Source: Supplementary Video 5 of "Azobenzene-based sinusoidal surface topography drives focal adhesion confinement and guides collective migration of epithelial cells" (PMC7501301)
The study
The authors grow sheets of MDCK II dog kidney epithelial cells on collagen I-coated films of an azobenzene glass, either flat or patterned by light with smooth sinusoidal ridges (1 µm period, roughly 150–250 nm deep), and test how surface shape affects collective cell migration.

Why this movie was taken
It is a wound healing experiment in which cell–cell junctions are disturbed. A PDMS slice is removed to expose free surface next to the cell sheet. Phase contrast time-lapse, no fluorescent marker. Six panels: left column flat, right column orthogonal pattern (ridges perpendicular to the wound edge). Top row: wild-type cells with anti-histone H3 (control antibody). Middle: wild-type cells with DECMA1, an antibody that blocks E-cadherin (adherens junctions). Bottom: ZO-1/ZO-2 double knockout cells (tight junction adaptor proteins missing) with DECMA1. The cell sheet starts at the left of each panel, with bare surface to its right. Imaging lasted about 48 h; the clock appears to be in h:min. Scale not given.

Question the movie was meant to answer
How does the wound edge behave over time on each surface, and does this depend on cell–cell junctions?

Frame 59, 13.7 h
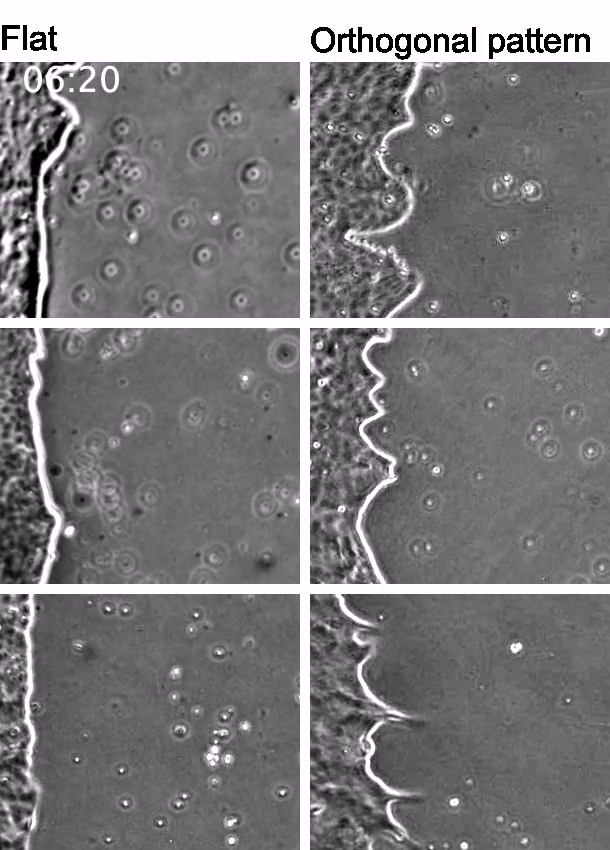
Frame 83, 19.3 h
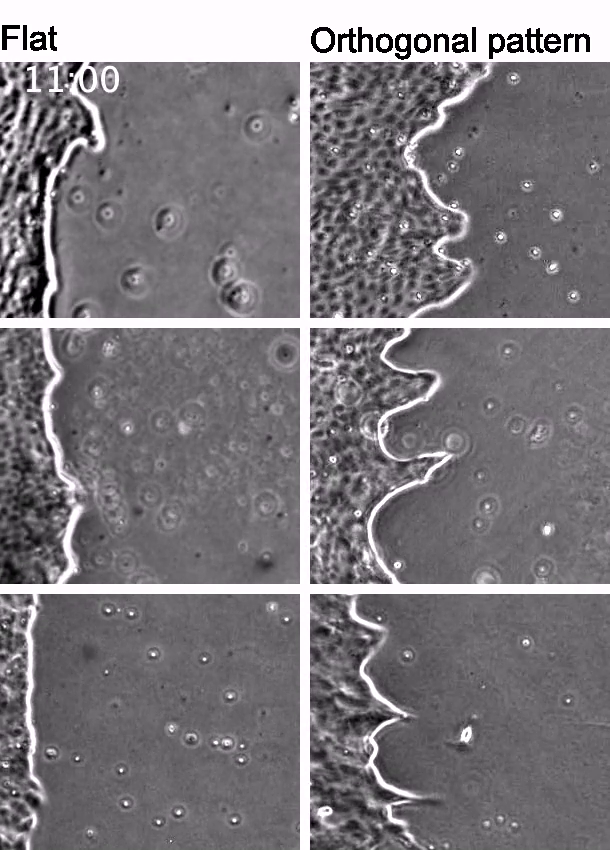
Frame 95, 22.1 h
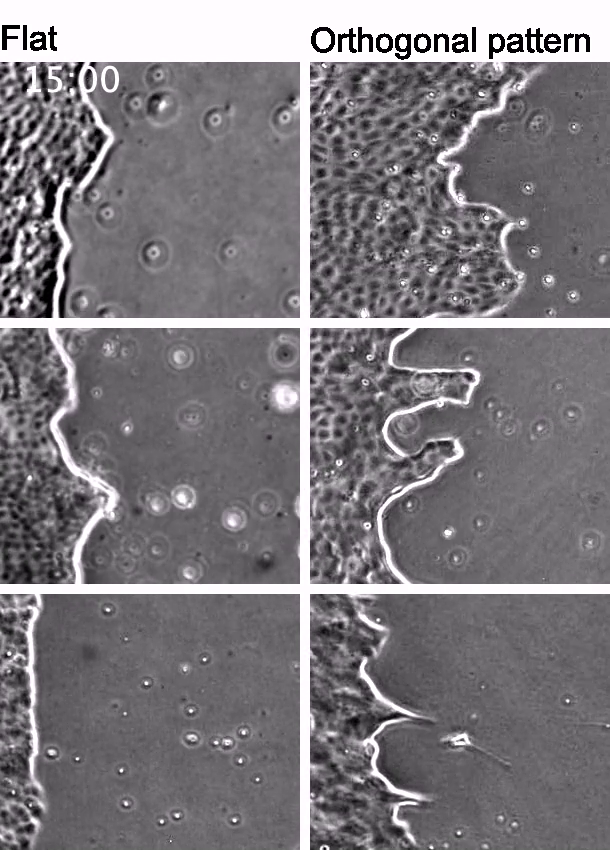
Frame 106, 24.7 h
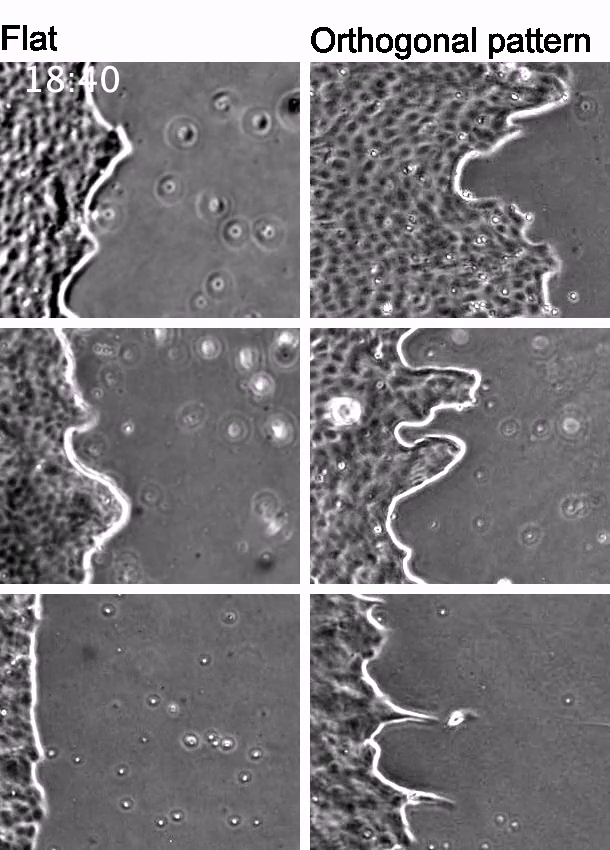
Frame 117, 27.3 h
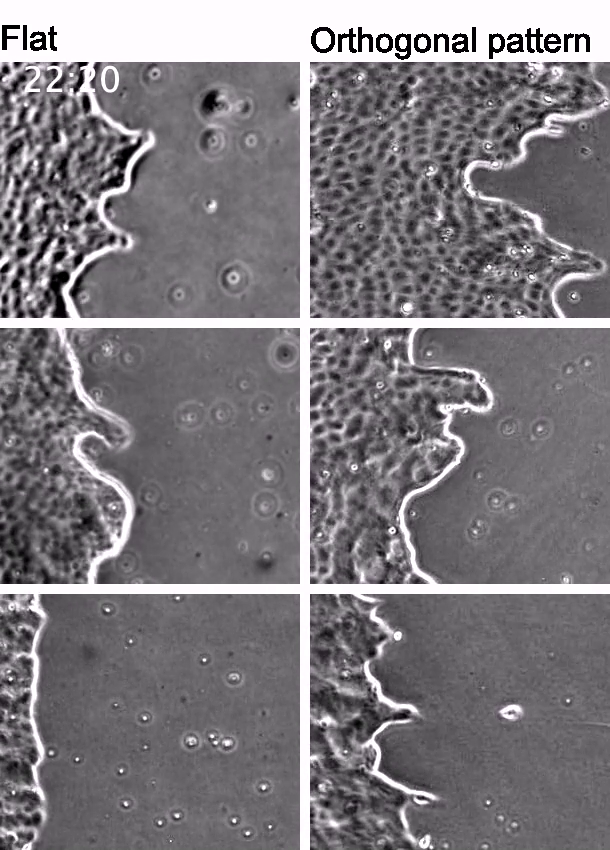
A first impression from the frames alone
Both escaping cells leave from the same outgrowth and lane, about 33 h apart. Seen: the two author-marked cells (10:00 and 43:40) detach from the same outgrowth at nearly the same height along the edge. At least two or three other points on this margin visibly shed nobody. A very faint line also seems to cross the bare surface ahead of this outgrowth in several frames, though it is close to the limit of visibility. Inference: escape may be a property of one lane, not a random failure of weak junctions. The lane could be a scratch or pattern defect, a collagen-rich strip, or material laid down by the first cell. If so, part of the 'cell loss' result is local to the substrate. Two events in one field could still coincide by chance.

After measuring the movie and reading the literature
Two cells leave one outgrowth; no shared lane
In one field, both cells that escaped (2 of 2) broke off the tip of the same thin outgrowth about a day and a half apart, but they then took different paths, and the faint line ahead, though real and there from the start, was detected only near the far edge of the view, so a special surface lane is not supported.

The deciding test cannot be run here: mapping escape sites over many fields. The movie shows one field of four imaged per sample and contains two escapes, so any cause is inferred.

Seen: when knockout cells treated with the E-cadherin-blocking antibody spread on ridges, about four outgrowths form, and 2 of 2 sustained escapes come from the middle one. A search of all 142 distinct frames recovered both cells and found no other body leaving the margin for open surface, though a small or dim cell could be missed. The first cell breaks free at 10:00. The second, circled at 43:40, stays tied by a thread until about 46:00-46:20, so the escapes are about 36 h apart. The outgrowth keeps its place throughout.

The proposed special lane is not supported. The faint line is real: before the first escape it is the strongest line in the panel, and it never moves. But it is detected only in about the last 40 pixels at the right edge, and the same test finds nothing nearer the outgrowth. The first cell crosses the line's height and leaves 5-12 pixels below it. The two cells' paths lie 16-23 pixels apart, about one cell length. A similar line is clear in the wild-type control ridge panel and marginal in the wild-type DECMA1 one. A flaw hidden under the sheet remains possible.

The simpler reading is a lasting, thin strand of weakly joined cells that breaks at its tip. Tip rupture is not limited to disrupted junctions: in Video 4 one untreated wild-type finger loses its tip group and then rejoins it. With four equal outgrowths, two escapes sharing one is about a one-in-four chance.

Several measurements do not fit a tidy cause. The lower outgrowth was longer for hours and shed nobody. The tip cell divides before the second escape but not the first, and a division-like pair at the lower tip led to no escape. So neither length nor division explains why this outgrowth sheds. A footprint left by the first cell might have helped regrowth near the root, since MDCK cells lay such footprints (PMC8257581), but it cannot explain the first escape.

The paper already reports escape from finger ends, and its Fig. 7a projection plots both diverging tracks. Break-off of single cells from strands is known elsewhere (PMC12410839). What is left is a small detail: both escapes share one outgrowth, in one field.

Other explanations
1. Scratch, fibre or pattern flaw as a guiding lane: about 12%. For: a real fixed line lies at nearly the same height and predates both escapes; something local may explain why only this outgrowth sheds. Against: no line detected from the outgrowth to x about 245; cell 1 crosses its height rather than following it; a line is also clear in the wild-type H3 ridge panel (7.8 against control range up to 1.7) and marginal in the wild-type DECMA1 ridge panel (2.9 against 2.4). Flaws below detection, or under the sheet at the root, are not excluded.
2. Footprint laid by cell 1: about 10%. For: cell 1 stayed about 11 h around x 125-165, y 115-155, where the finger later regrew; MDCK cells lay adhesive footprints (PMC8257581). Against: cannot explain escape 1; cell 2 does not follow cell 1's path beyond x 165.
3. Collagen-rich strip: about 5%, untested. No collagen label here; the paper's AFM found no fibres at the working concentration.
4. Tip division as the trigger: about 3% as a general cause; 1 of 2 escapes, and one division-like pair without escape.
5. The line is a video artefact: rejected; stationary and strong in separate time blocks.

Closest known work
Nearest: PMC7501301 (source; passages opened) reports escape from finger ends and plots both tracks. Left as new: only that both escapes share one finger about 36 h apart, in one field. PMC12410839 (passages opened): single-cell break-off is the commonest rupture of an invading strand, and in its model strong cell-cell adhesion gives fewer, larger ruptures; same kind of event, but cancer cells in microchannels with a serum gradient. PMC8257581 (passages opened): MDCK cells deposit fibronectin and laminin footprints that attract later movement; the relay rival, but isolated cells, no escape from a sheet. Abstracts only, not opened: PMC10431708, PMC13568528, PMC5618285.

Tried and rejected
Line as an averaging artefact: rejected. Line as cell 1's trail: rejected, it predates escape 1. Continuous line from finger to edge: not detected, with the visible segment as positive control. Cell 1 running along the line: rejected. Cell 2 retracing cell 1: rejected beyond x 165. Other escapers: none sustained among free-body tracks, with cells 1 and 2 as positive controls. Longest outgrowth always sheds: rejected. Tip division as the common trigger: not supported, 1 of 2. Lone wild-type cell in Video 4 as an escaper: rejected, it already lay ahead of the sheet by frame 70 and moved back to it. No clustering statistic is possible with two events.

